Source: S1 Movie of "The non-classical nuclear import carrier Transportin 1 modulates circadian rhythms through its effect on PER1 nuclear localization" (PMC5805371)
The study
The authors use RNAi in human U-2 OS osteosarcoma cells to test how components of the nuclear transport machinery, including the import carrier Transportin 1 (TNPO1), affect circadian rhythms and where clock proteins are located in the cell.

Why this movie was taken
It is the control recording for fluorescence recovery after photobleaching (FRAP) experiments. Live U-2 OS cells carry a non-silencing control shRNA and express the clock protein PER1 (mouse sequence) fused to the fluorescent protein Venus, shown in green; brightness reports the amount of unbleached PER1-Venus. Nuclear fluorescence of selected cells is bleached with light, then the same field is imaged over time. Single panel, confocal microscope, 60x objective, 37°C, 5% CO2. Printed labels run from "prebleach" to t = 58 min. The methods give one picture every 2.5 min, but the exact spacing in this file is uncertain. No scale bar is visible in the first and last frames.

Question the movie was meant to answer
After nuclear PER1-Venus is bleached in control cells, does nuclear fluorescence change over the following hour, and if so how fast?

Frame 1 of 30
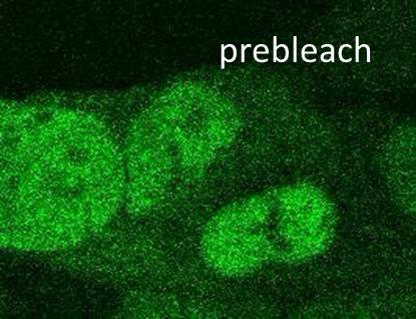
These U-2 OS cells hold most of their PER1-Venus in the nucleus: the nuclei stand out brightly, while the surrounding cytoplasm carries a weak but detectable signal. PER1 is a repressor of the circadian clock; from other work, it acts in the nucleus with PER and CRY partners to inhibit CLOCK-BMAL1. At roughly 160 kDa or more, the fusion is too large to diffuse readily through nuclear pores, so it needs import carriers to enter, and PER proteins can also be exported through CRM1. The nuclear enrichment therefore probably reflects import, export and retention by binding partners, but one still image cannot separate these.

Within the nuclei, PER1-Venus fills the nucleoplasm and is sparse in dark patches, probably nucleoli. The nuclei differ in brightness, with a dimmer one at the far edge of the field, probably because expression varies between cells, although focal depth could contribute.

No nucleus has been bleached yet, so this is the baseline. Bleaching will destroy the fluorescence of nuclear Venus but leave the protein in place. Any later return of nuclear signal would mainly report entry of unbleached cytoplasmic PER1-Venus, with new synthesis and Venus maturation possibly adding to it over an hour. Control shRNA leaves the carriers, including TNPO1, at their normal levels.

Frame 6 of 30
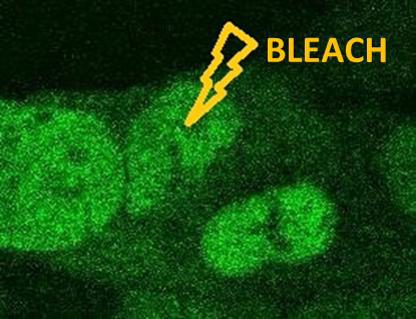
The PER1-Venus distribution has not visibly changed. The nucleus marked for bleaching, the lobed one between the large nucleus at the edge and the compact bright one, still holds its nuclear signal, and its neighbours keep the same brightness, outlines and dark nucleolus-like patches. The speckle also looks the same as before, so this is probably the baseline picture held under the bleach marker, and it says nothing about PER1 movement over this interval.

The marker does identify the test cell. Its cytoplasm still carries weak PER1-Venus, the pool that could supply unbleached protein after the pulse. That pool is dim compared with the nucleus, so import of existing protein alone may restore only part of the original signal, although the cytoplasm's larger volume could partly compensate. Unmarked nuclei may serve as references for imaging-related fading, provided they are not bleached as well.

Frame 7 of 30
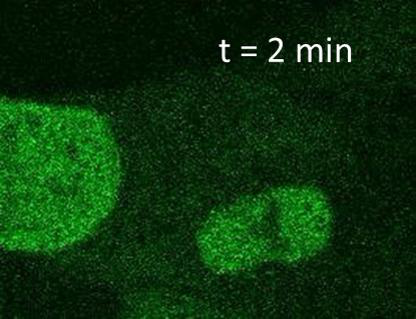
The lobed nucleus has lost nearly all of its visible PER1-Venus: at 2 min about a fifth of its signal above background remains, slightly less than the surrounding cytoplasm, and its outline can no longer be made out. A loss this abrupt and confined to the nuclear outline fits destruction of the fluorophore rather than PER1 export or degradation. The protein is probably still inside, dark, and still occupying its binding partners. The dim nucleus at the far edge falls just as steeply, within its own outline and in place, so it was almost certainly bleached too and is a second test nucleus, though cut off by the field.

With so little fluorescent PER1 left, redistribution within the nucleus cannot restore the signal; true recovery needs unbleached protein to pass through the pores.

The test cell's cytoplasm loses nearly half its signal, probably because bleaching light also hit protein above and below the nucleus, which would shrink the supply. The large and compact neighbours stay bright but dim by roughly a fifth to a quarter. That shared dip could be a focus change or Venus molecules driven briefly into a reversible dark state, which is known for GFP-type tags and can mimic the first part of a recovery (PMC4169462).

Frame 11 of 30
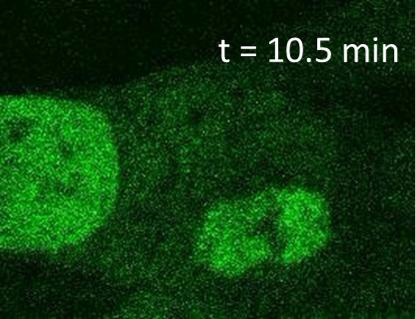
The bleached nucleus begins to regain PER1-Venus at once: its signal above background roughly doubles, from about 19% of the prebleach level at 2 min to about 42% at 10.5 min. It starts slightly below its cytoplasm and is already above it by 5.5 to 8 min, and a small darker spot, possibly a nucleolus, becomes discernible within it from about 8 min. A nuclear excess fits unbleached PER1 entering and being retained, although by eye the edge is still indistinct and the nucleus stays far dimmer than its neighbours. The bleached nucleus at the far edge also re-emerges faintly over its own cytoplasm by 8 to 10.5 min, so the return is not peculiar to one cell.

The large unbleached nucleus brightens too, by about a fifth, and the compact one similarly, reversing much of their dip after the bleach. A focus change or Venus leaving a reversible dark state could do this, so part of the test nucleus's early gain may not be import; its rise is much larger in proportion, however. Since diffusion within a nucleus typically takes seconds to a minute or so, refilling over many minutes points to entry through the pores, or the small cytoplasmic supply, as limiting.

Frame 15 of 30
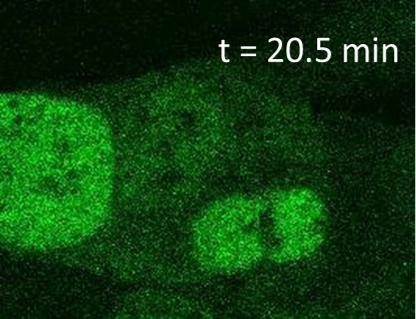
The bleached cell continues to rebuild its nuclear PER1-Venus pool, gradually and without any visible jump. Between 10.5 and 20.5 min the nuclear signal climbs from about 42% to 55% of its prebleach level, and the nucleus becomes distinguishable from its cytoplasm. Both lobes gain together, and the whole of the former nuclear outline refills, with small dark spots, probably nucleoli, standing out within brighter nucleoplasm. A growing nuclear excess fits net import, because simple equalisation across the pores would not be expected to concentrate this large protein in the nucleus.

The rise is already slower than in the first ten minutes, and after 20 min this nucleus has only about half the signal of the large neighbour. Slow carrier-mediated entry, a small cytoplasmic supply, or export of some newly imported protein could each hold it back.

The unbleached nuclei rise by only about 5 to 7% before levelling off, against roughly a third for the test nucleus, so general brightening cannot account for the gain. Their dark patches and the compact nucleus's cleft change shape slightly, probably through small nuclear movements or focus shifts.

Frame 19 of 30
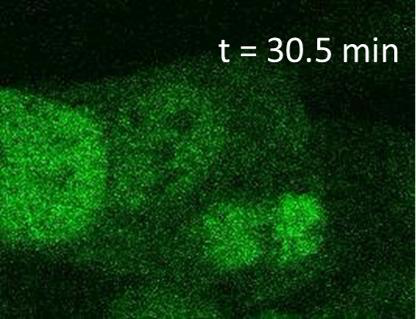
The bleached cell keeps adding unbleached PER1-Venus to its nucleus, enough that the whole lobed nucleus reads as a nucleus again, somewhat rounder than before bleaching. By 23 to 25.5 min its edge stands out from the cytoplasm and dark patches, probably nucleoli, sit within brighter nucleoplasm. Its signal reaches about 64% of the prebleach level at 28 min, then slips a little at 30.5 min, when both unbleached nuclei and the cytoplasm are also dimmer, so that slip is probably focus rather than PER1 loss. This strengthens the case for net import and nuclear retention, although newly made, maturing Venus could contribute. The nucleus still has little more than half the signal of the large neighbour.

The neighbours lose some signal over the same interval, so general brightening cannot explain the gain. The large nucleus dims modestly, while the compact one shrinks in section and its cleft broadens into a wide gap. The shape change suggests that the compact nucleus is moving or tilting out of the focal plane, possibly with some imaging-related fading, rather than exporting PER1. It is therefore now a poor quantitative reference.

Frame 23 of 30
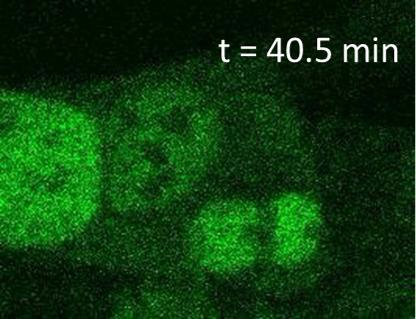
The bleached cell keeps its renewed nuclear excess of PER1-Venus and adds a little more, at a slower pace than before. Its nucleus is better defined at 40.5 min, with sharper dark patches, probably nucleoli, and its signal has reached about 67% of the prebleach level. Some of the improvement comes at 33 min, when both unbleached nuclei also brighten and sharpen, so a return toward focus probably explains that step. From 33 to 40.5 min, however, the test nucleus climbs steadily by about 7% while the large nucleus does not change, which fits continued net import. The weaker signal between this nucleus and the cell's far edge is cytoplasm, which also lay outside the nuclear outline before bleaching.

The rebound of the large nucleus and the larger section of the compact one suggest that their dimming at 30.5 min was mostly a focus effect, not fading or PER1 loss.

The cytoplasm does not dim as the nucleus fills, so an exhausted cytoplasmic supply is not evident. Export, or slow carrier-mediated entry, could limit the rate. The nucleus still has only about 60% of the large neighbour's signal.

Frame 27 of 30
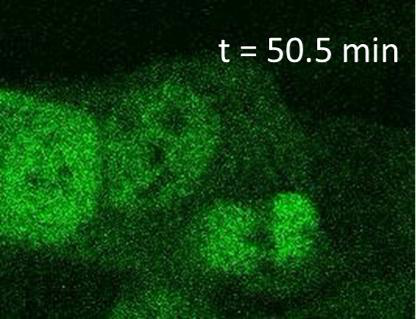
The bleached cell maintains its nuclear excess of PER1-Venus and adds a little more over these 10 minutes. The nucleus has a clear rounded edge against the cytoplasm at 50.5 min, with compact dark patches, probably nucleoli, in brighter nucleoplasm, and its signal has moved from about 67% to 72% of the prebleach level. The rise is small but holds across most of the interval, and it comes while the large nucleus and one half of the compact nucleus dim slightly, so general brightening is unlikely to explain it. Continued slow net import fits, with entry now probably only slightly exceeding export and local fading; newly matured Venus could also contribute.

The large nucleus's two small dark spots sharpen as it dims, which suggests a shift in focal depth rather than PER1 loss.

After 50 minutes, recovery remains incomplete: the test nucleus carries about two thirds of the large neighbour's signal, although before bleaching the two were nearly as bright.

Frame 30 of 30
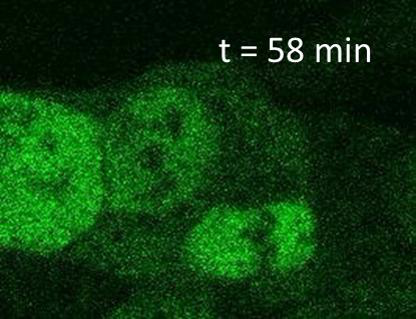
The bleached cell holds its partly rebuilt nuclear PER1-Venus pool, with little net gain after 50.5 min. Its nuclear signal dips by about a tenth at 53 min while the large nucleus stays steady, then climbs back and is marginally the highest of the recovery at 58 min, about 74% of the prebleach level. The nucleus again stands out from the cytoplasm around two dark patches, probably nucleoli. A dip that reverses within minutes is more likely a local shift of this nucleus in the focal plane, since its dark patches blur at the same time, than a burst of PER1 export.

Over the last 25 minutes the signal has still crept upward while the large nucleus has not, so recovery is slowing but a true plateau is not established. Import may be approaching balance with export and fading. The unbleached nuclei stay much brighter; their dark patches and the compact nucleus's cleft change shape, probably through small movements or focus shifts.

Over the hour, this control nucleus recovers over tens of minutes, fastest in the first ten to fifteen, and incompletely. That fits net import with nuclear retention, possibly helped by new synthesis, but this recording alone cannot identify the carrier or show TNPO1's contribution.

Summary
These U-2 OS cells concentrate PER1-Venus in the nucleus, where it fills the nucleoplasm but is sparse in dark patches, probably nucleoli. The fusion is too large to diffuse readily through nuclear pores, so nuclear enrichment probably reflects carrier-mediated import, export and retention by partners. In other U-2 OS work, knocking down importin β (KPNB1) keeps PER1-Venus out of the nucleus (PMC4597257).

By 2 min the bleached lobed nucleus had fallen to about 19% of its prebleach signal, slightly below its cytoplasm. A second, dimmer nucleus at the field's edge was bleached with it. Two unbleached neighbours stayed bright after a shared dip of about a fifth to a quarter. The lobed nucleus then regained signal, fastest at first: about 42% of prebleach at 10.5 min, 55% at 20.5, 62% at 30.5, 67% at 40.5 and 74% at 58 min. A nuclear excess over cytoplasm was present by about 8 min and clear by 20.5 min. Net import with retention fits best; newly matured Venus and, early on, reversibly darkened Venus may contribute.

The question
Yes: nuclear PER1-Venus returns over tens of minutes and incompletely within the hour. Frames 1 and 7 show the loss; frames 11, 15, 23 and 30 show the return. In this nucleus the curve has a half-time of roughly 11 to 13 min, whether the signal is taken alone, against the large neighbour or against its own cytoplasm. About two thirds of the lost displayed signal came back by 58 min. These are estimates: the display scale is unknown and, if it is nonlinear, the regained share could be nearer half. General brightening cannot explain the return, because the nucleus gains on its own cytoplasm and on an unbleached neighbour.

The rate rests on one fully visible nucleus; the edge nucleus re-emerges early but cannot be measured well. The neighbours' dip and rebound warn that focus or reversible dark states of the fluorophore may inflate the first minutes (PMC4169462). A slow rise persists after 33 min, so a plateau is not proven. This control movie alone cannot identify the carrier. In the companion Tnpo1-knockdown movie, two bleached nuclei reached only about a quarter to a third of prebleach signal by 58 min. That points toward slower recovery, but their bleaching was deeper and single movies cannot establish a difference.

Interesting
1. The test cell's cytoplasm loses nearly half its signal at bleaching, brightens over the next 15 to 20 min and then stays level while the nucleus keeps filling. Export, synthesis or a shared optical rebound may replenish it, so an exhausted supply is not evident. Confidence is moderate, because the cell borders are hard to see. Test: quantify both compartments with CRM1 inhibited (leptomycin B) or translation blocked (cycloheximide).

2. Returning PER1-Venus again leaves the dark patches empty, so newly arrived protein quickly adopts the prebleach pattern. Exclusion from nucleoli, or lack of binding there, could explain this. Confidence is high for the pattern and moderate that the patches are nucleoli. Test: co-image a nucleolar marker such as fibrillarin, and bleach small nuclear spots to measure mobility.

3. The compact nucleus's cleft changes from a narrow groove to an apparently complete gap at 40.5 min, then is partly bridged at 58 min. A deep envelope fold may be moving, or the nucleus may be tilting through the focal plane. Confidence is high for the change and low for active reshaping. Test: z-stacks with a lamin marker.

